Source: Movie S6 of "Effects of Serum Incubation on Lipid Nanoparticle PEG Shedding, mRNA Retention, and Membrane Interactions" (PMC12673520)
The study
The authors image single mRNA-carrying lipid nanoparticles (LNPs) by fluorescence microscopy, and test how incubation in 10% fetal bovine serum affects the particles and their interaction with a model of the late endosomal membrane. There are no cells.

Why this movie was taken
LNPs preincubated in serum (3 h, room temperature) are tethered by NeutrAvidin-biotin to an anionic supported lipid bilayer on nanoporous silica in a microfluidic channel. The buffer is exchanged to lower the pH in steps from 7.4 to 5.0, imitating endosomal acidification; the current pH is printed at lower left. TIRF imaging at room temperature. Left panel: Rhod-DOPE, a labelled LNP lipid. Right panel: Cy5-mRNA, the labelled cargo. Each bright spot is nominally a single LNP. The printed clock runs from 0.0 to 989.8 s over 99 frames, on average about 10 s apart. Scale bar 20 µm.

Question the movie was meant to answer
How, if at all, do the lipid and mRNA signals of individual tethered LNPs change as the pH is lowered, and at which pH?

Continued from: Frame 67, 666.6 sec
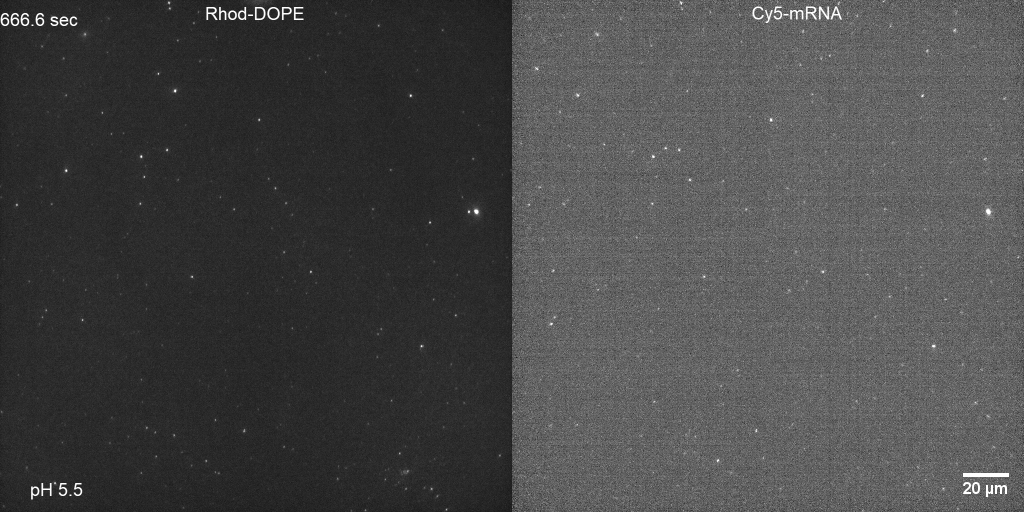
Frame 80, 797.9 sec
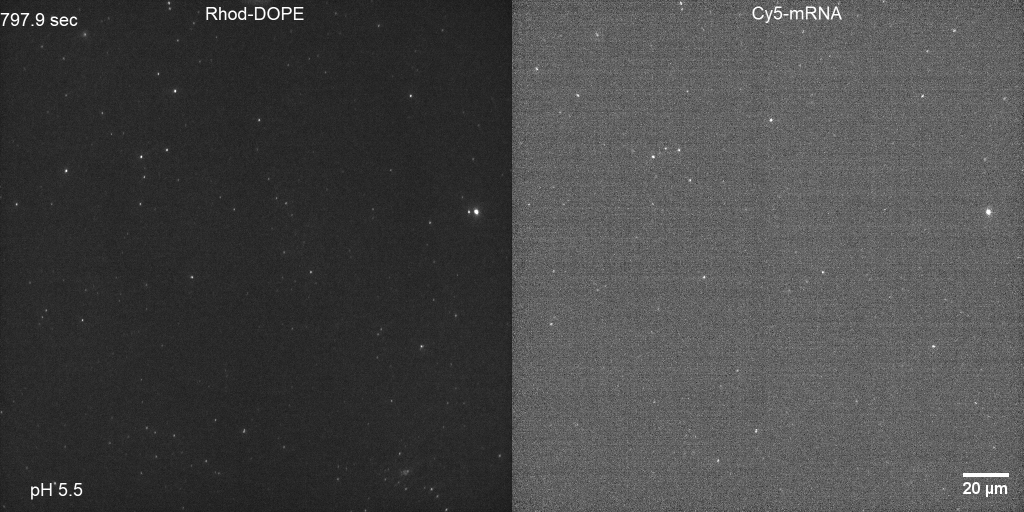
The LNPs that survived pH 5.75 also withstand about 130 s at pH 5.5. The possible delayed response does not come: no burst of lipid loss and no clear new Rhod-DOPE haze appears, and most survivors, including the large loaded particle and its small neighbour, keep compact lipid signals. The fusion-competent LNPs were probably largely used up at pH 6.0 and 5.75, and more protonation does not overcome whatever blocks the rest, perhaps adsorbed protein, composition or poor membrane contact.

The LNPs also stay in place, as they have since late in the pH 6.0 step, unlike the drifting ones at pH 7.4 and 6.5. The mobile particles may have fused or detached, or stronger charge attraction to the anionic membrane may hold the survivors.

Cy5-mRNA fades more than lipid, gradually and mostly in the dimmer spots, some of which sink into the background. Cy5 bleaching is a likely cause, though slow release cannot be excluded. In the upper left, some mRNA spots with little or no lipid partner persist, so remnant cargo can remain bound for minutes.

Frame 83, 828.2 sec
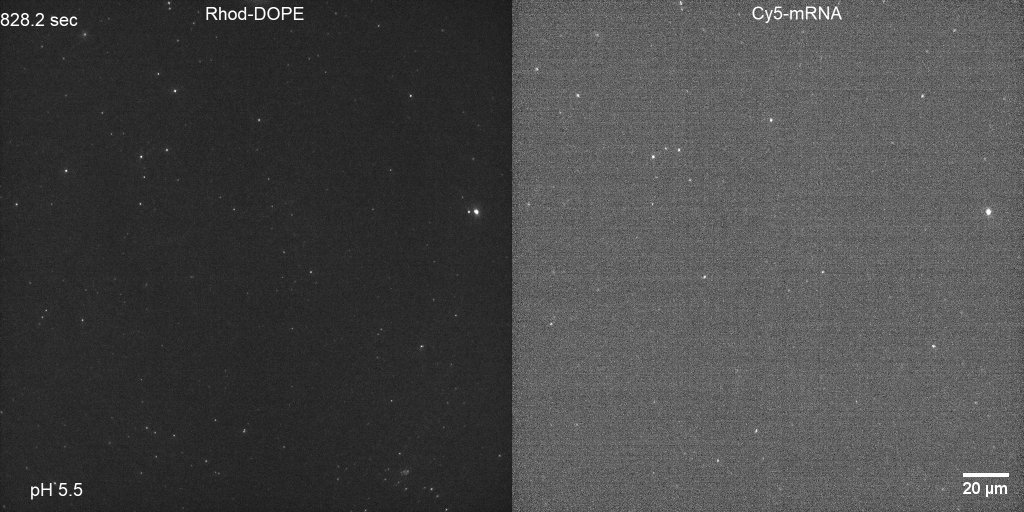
The LNPs at pH 5.5 still produce no fusion burst, but at least one survivor now responds. A loaded LNP just left of centre keeps its compact Rhod-DOPE signal until 808 s and loses most of it by 818 s, about two thirds and then slightly more, while its Cy5-mRNA stays at the same site, compact and about as bright. Because the mRNA remains, the particle has not detached, and because neighbours keep their lipid, bleaching is an unlikely cause. The probable event is rapid lipid mixing with the membrane, with the haze too dilute to detect after 10 s.

This is the clearest case so far of lipid transfer without prompt cargo release. The mRNA is probably held by residual ionizable lipid, or by attachment to the membrane. It shows that survivors are slow to respond, not all blocked. One fainter lipid spot to the side of the large loaded particle disappears at the same time, without a clear mRNA partner, so fusion and detachment cannot be separated there. Most other survivors stay unchanged.

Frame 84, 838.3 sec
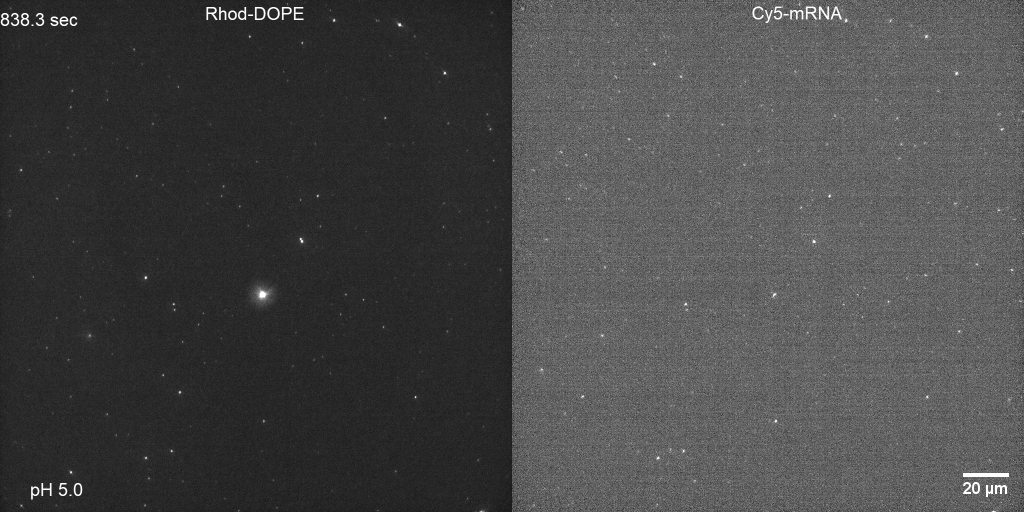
The LNPs have just been stepped to pH 5.0, and a resistant fraction still holds both lipid and mRNA. The field has moved by about 135 µm, but some 40% of it overlaps the previous one, and there all 9 clear lipid puncta and 8 of 9 clear mRNA spots are found again in the same arrangement. The switch thus causes no immediate response in LNPs that can be followed individually, though a response could lag the label as it did at pH 5.75.

In the newly exposed part, compact puncta include a bright loaded pair near the centre and a very bright lipid particle with a halo. This large particle also carries a compact mRNA spot, about as bright as that of the pair though modest for so much lipid, and is probably a lipid-rich aggregate; one frame cannot show whether the halo is spreading lipid or optical glare. A smaller hazy lipid spot with mRNA, at lower left, lies in the overlap and looked the same throughout pH 5.5, so it is an old, stable particle rather than a recent fusion. Other mRNA spots lack clear lipid and may be remnants.

Dim mRNA spots are more numerous in the newly exposed area than in the strip already imaged at pH 5.5, while lipid puncta are equally dense. This favours Cy5 bleaching as part of the earlier fading, though local variation is possible.

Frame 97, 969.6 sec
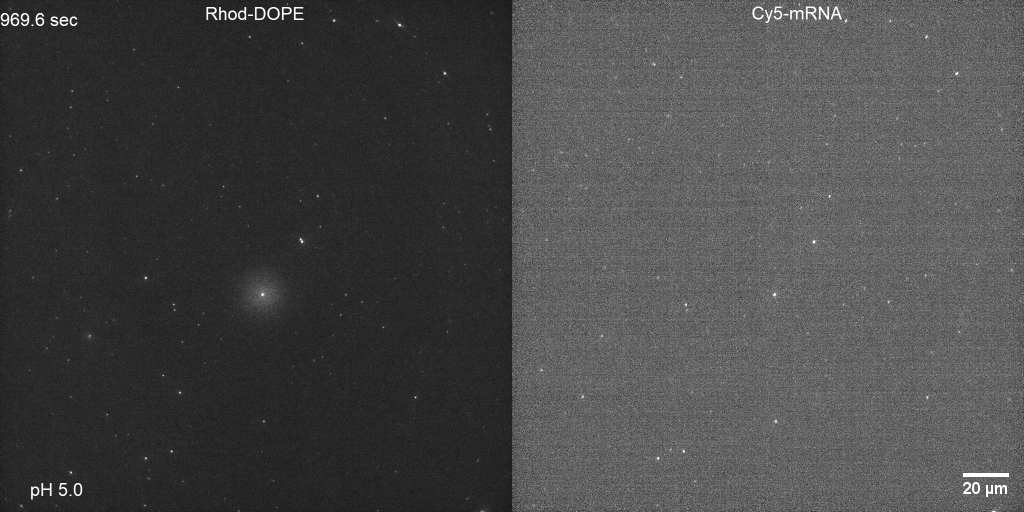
At pH 5.0 one large holdout finally fuses with the membrane, while nearly all the other surviving LNPs keep compact Rhod-DOPE signals. The very bright lipid particle near the centre stays intact until at least 959.5 s, then within the next 10 s collapses into a cloud more than 20 µm wide (half-maximum width about 14 µm) with a small core. That spread within 10 s fits lipid diffusing in a fluid bilayer. Its Cy5-mRNA stays compact, with no change beyond its usual flicker, so cargo is not promptly lost. The delay of at least two minutes at pH 5.0 suggests that a rare local step, such as a breach in adsorbed protein, limits fusion more than charge does.

The particle's earlier halo stayed constant, so it was probably glare. The hazy particle at lower left also never spreads, as expected of a stable aggregate. Two faint lipid spots without clear mRNA partners are lost along the way, by fusion or detachment. Dim Cy5-mRNA spots fade gradually while lipid persists, favouring bleaching, though slow release remains possible.

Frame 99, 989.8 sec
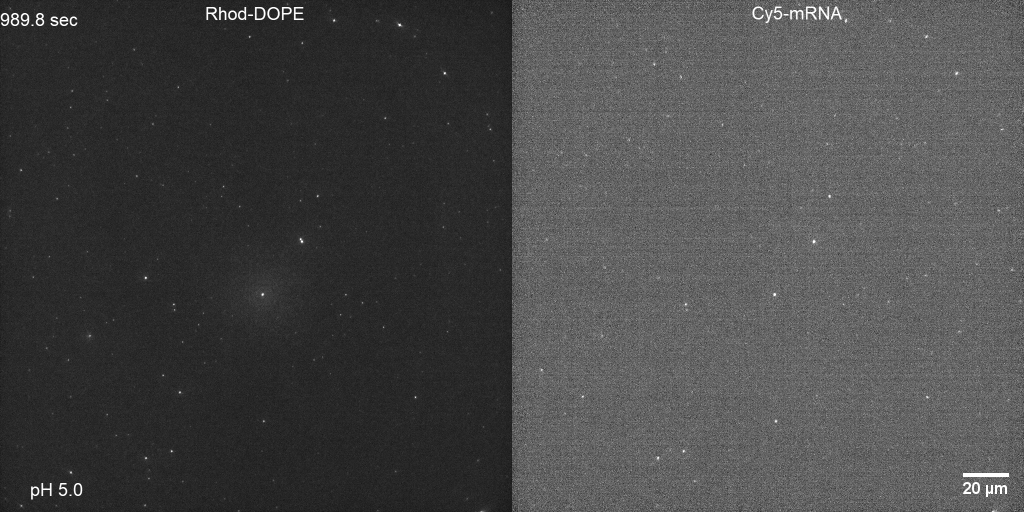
The fused holdout's lipid keeps dispersing through the bilayer at pH 5.0. Its Rhod-DOPE cloud fades and widens from about 14 to 25 µm at half maximum in 20 s. That growth implies a diffusion coefficient of about 2 µm²/s, close to the 2.6 µm²/s reported for Rhod-DOPE leaving fused MC3 LNPs in a similar bilayer (PMC11363135), so the membrane is still fluid at pH 5.0. The total signal in the cloud stays nearly constant while it flattens, which points to one main pulse of lipid rather than continued feeding from the particle.

A compact lipid core remains, and the Cy5-mRNA at the same site stays bright, so fusion was probably incomplete, leaving mRNA bound to residual, perhaps ionizable, lipid. This strengthens the case that lipid transfer need not release cargo promptly.

No other LNP clearly fuses; the bright pair and most survivors keep their lipid, while faint Cy5-mRNA spots fade slightly or flicker near noise. Across the movie, fusion begins at pH 6.0, where most particles are lost, is fastest and most synchronous at 5.75, and is rare afterward.

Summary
MRNA-carrying LNPs, preincubated in serum, are tethered to an anionic bilayer that mimics the late endosomal membrane. Acid should protonate their ionizable lipid, drawing them to the bilayer and favouring fusion, which spreads Rhod-DOPE into it. At pH 7.4 (0-141 s) and 6.5 (151-313 s) the LNPs stay compact and loaded; some drift as whole particles, all in one direction. Fusion begins about 20 s into pH 6.0 (323-485 s), from 343 s: nearly 40% of the lipid puncta are gone by 384 s and about 60% by 485 s, along with many mRNA spots, and the drift stops by about 424 s. At pH 5.75 a burst removes half of the remaining puncta within 10 s and over 60% by 515 s, with slow losses to 656 s. Survivors respond only rarely at pH 5.5 (one loaded LNP loses most of its lipid by 818 s) and pH 5.0, where a large particle collapses between 959.5 and 969.6 s and its lipid spreads at about 2 µm²/s to 989.8 s. Some mRNA outlasts its particle's lipid loss.

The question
The movie largely answers it for lipid: no widespread change at pH 7.4 or 6.5 (0.0, 282.8 s), onset and most losses at pH 6.0 (343-485 s), the fastest burst at 5.75 (494.9 versus 515 s), and few events at 5.5 and 5.0 (818, 969.6 s). mRNA also falls widely at pH 6.0 and 5.75. At sites that lose lipid about a third to a half of its signal typically remains shortly afterwards, but release, detachment and Cy5 bleaching cannot be fully separated. The field moves at each step, yet parts of it overlap at every step except that to pH 6.0. Nearly all LNPs in the overlaps survive the switch itself, so the losses occur during each hold, after a lag. Because pH falls with time, a delayed response to an earlier step could look like a lower threshold. In the companion movie of untreated particles, only about 13% of lipid puncta disappear at pH 6.0 and 21% at 5.75, against about 60% and 70% here, so serum-treated particles fuse or leave more readily in this comparison of one movie each. An earlier study of untethered LNPs found the opposite tendency, serum shifting binding and disintegration to lower pH (PMC9798854).

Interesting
1. mRNA can stay where its LNP has lost lipid (606-656, 818, 970-990 s). Lipid mixing may precede release, with cargo held by residual ionizable lipid or the membrane. I am confident about the persistence, less about the cause. Single-particle traces with a soluble quencher or RNase would show whether the mRNA is exposed.

2. A minority of LNPs resists to pH 5.0 after the burst. Protein coating, composition or poor membrane contact may block them. The resistance is clear, its cause a guess. Labelled serum proteins and a direct jump to pH 5.0 could separate coating from acid history.

3. Some LNPs drift in a shared direction at pH 7.4 and 6.5, about 5-10% of mRNA spots stepping per 10 s, but almost none move after about 424 s at pH 6.0. Charge attraction may pin them as fusion sets in, or the mobile ones may have fused or detached first. Confidence is high for the loss of movement, low for pinning. Tracking one field at controlled flow, on anionic and neutral bilayers, would test it.

